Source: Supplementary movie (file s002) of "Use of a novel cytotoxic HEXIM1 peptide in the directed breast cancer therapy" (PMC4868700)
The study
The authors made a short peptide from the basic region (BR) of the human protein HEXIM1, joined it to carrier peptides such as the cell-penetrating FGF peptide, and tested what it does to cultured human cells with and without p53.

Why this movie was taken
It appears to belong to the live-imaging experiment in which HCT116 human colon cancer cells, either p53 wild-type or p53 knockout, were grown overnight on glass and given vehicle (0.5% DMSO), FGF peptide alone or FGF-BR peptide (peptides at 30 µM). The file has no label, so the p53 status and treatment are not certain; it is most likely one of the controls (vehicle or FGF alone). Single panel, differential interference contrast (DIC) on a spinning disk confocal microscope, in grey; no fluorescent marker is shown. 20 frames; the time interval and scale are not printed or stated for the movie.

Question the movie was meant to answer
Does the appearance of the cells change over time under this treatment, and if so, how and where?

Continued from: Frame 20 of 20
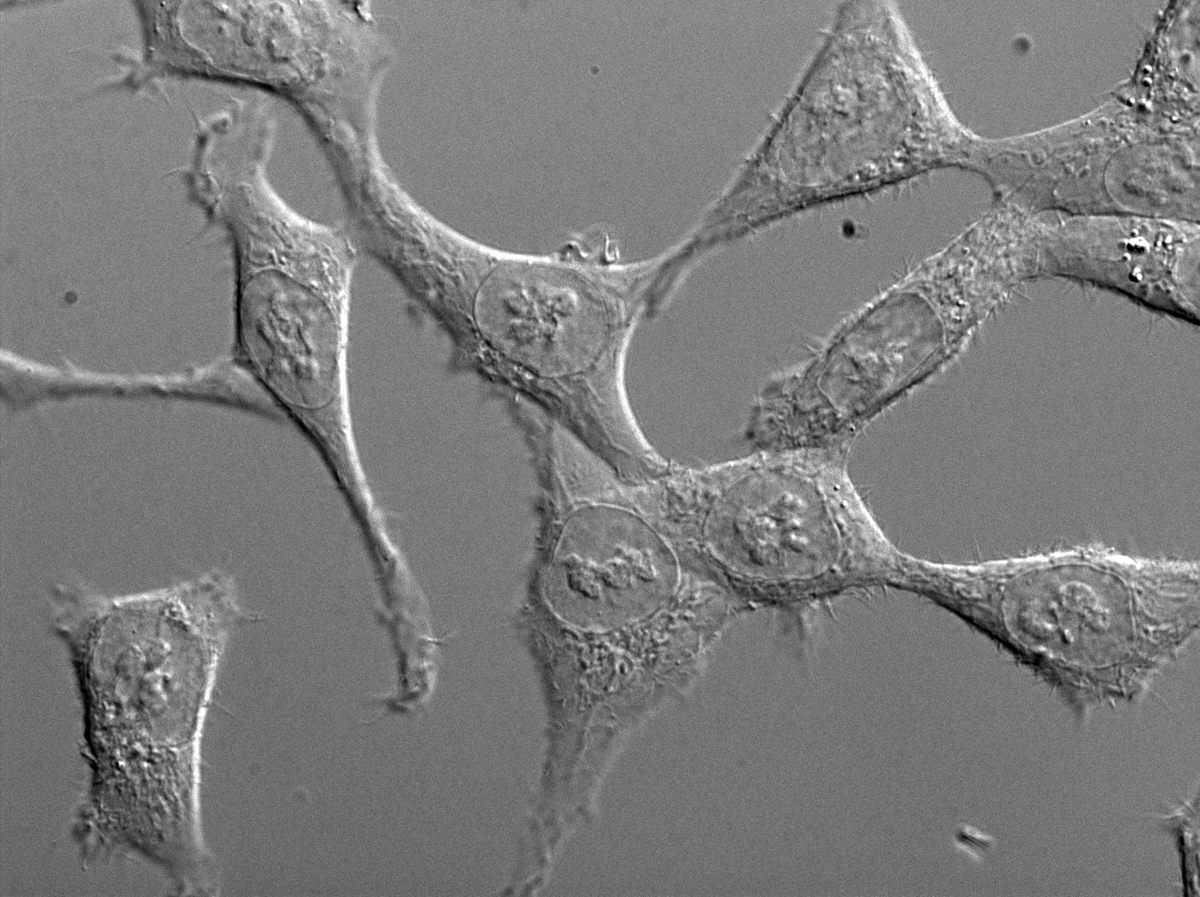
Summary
These cells hold a loosely connected network on the glass while continually testing their edges, probably through branched-actin assembly opposed by actomyosin contraction and weak adhesion. Times are frame numbers because the interval is unknown. At frame 1 the cells are well spread with ruffled tips. By frames 3-5 many tips have pulled in, though the left-hand triangular cell keeps ruffling at frame 3 and new loops rise on the isolated cell at frame 5. From frames 8 to 11 folded ruffles appear at separate sites, and the spindle-shaped cell pushes out a side arm, which shrinks to a spiked peak by frame 14. Through frames 17-20 activity shifts between sites, as when the bridging cell loses one ruffle and raises another on its opposite edge.

Not everything reverses. The left-hand triangular cell becomes slimmer, its lower arm lengthens mainly between frames 11 and 17, and its nucleus travels about half its own length toward the upper arm. Neighbouring cells at the right progressively close the gap between them. Nuclei and lobed nucleoli persist, with no widespread blebbing or swelling.

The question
Partly answered. The cells do change, mainly at tips and flanks, where ruffles form and withdraw (compare frames 1, 5, 11, 14 and 20), and a few cells reshape gradually. I see no progressive sign of acute injury: frame 20 still shows attached, motile cells with continuous nuclear outlines and lobed nucleoli. The study's other movie, also unlabelled, shows what injury looks like in DIC: by its frames 3-5 cells fill with granules and vacuoles, retract and throw out large clear blebs, and they then almost stop moving. Coarse, strongly refractile texture there rises about fivefold, but only by about a quarter here. The contrast fits vehicle or FGF peptide alone here, but a slow or weak response to FGF-BR could still look the same. The movie cannot establish treatment, p53 status or elapsed time. DIC also cannot show membrane permeability, HEXIM1 or P-TEFb activity, so labelled, matched movies are needed.

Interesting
1. The two neighbours at the right reduce the gap between their arms to about a quarter of its starting area by frame 11 and almost eliminate it by frame 17. Their contact lengthens while the lower arm thickens roughly threefold and that cell's nucleus comes into view, so the cell body is moving in; cadherin-based zippering may help, but that is a guess. Imaging tagged E-cadherin, with and without calcium removal or blocking antibody, would test it.

2. The left-hand triangular cell's nucleus turns from lying obliquely to nearly upright as it moves, by about 30 degrees from frame 1 to 20. Its length-to-width ratio is about 1.6 at both ends, so it turns more than it narrows; a passing slimming near frame 14 is uncertain because I traced the outline by eye. Actomyosin pull on the nucleus or reshaping of the cell around it could do this. Three-dimensional imaging of DNA, lamin and actin, plus myosin inhibition, would tell.

3. The lower right neighbour contains strongly refractile granules, a few already visible at frame 1 and a conspicuous cluster by frame 8. The cluster then shifts toward the elongated cell as the nucleus behind it enters the field, so much of the apparent increase is probably contents moving into view. They could be lipid droplets or endolysosomes; my confidence in their identity is low. BODIPY, LysoTracker and a wider field would separate these.

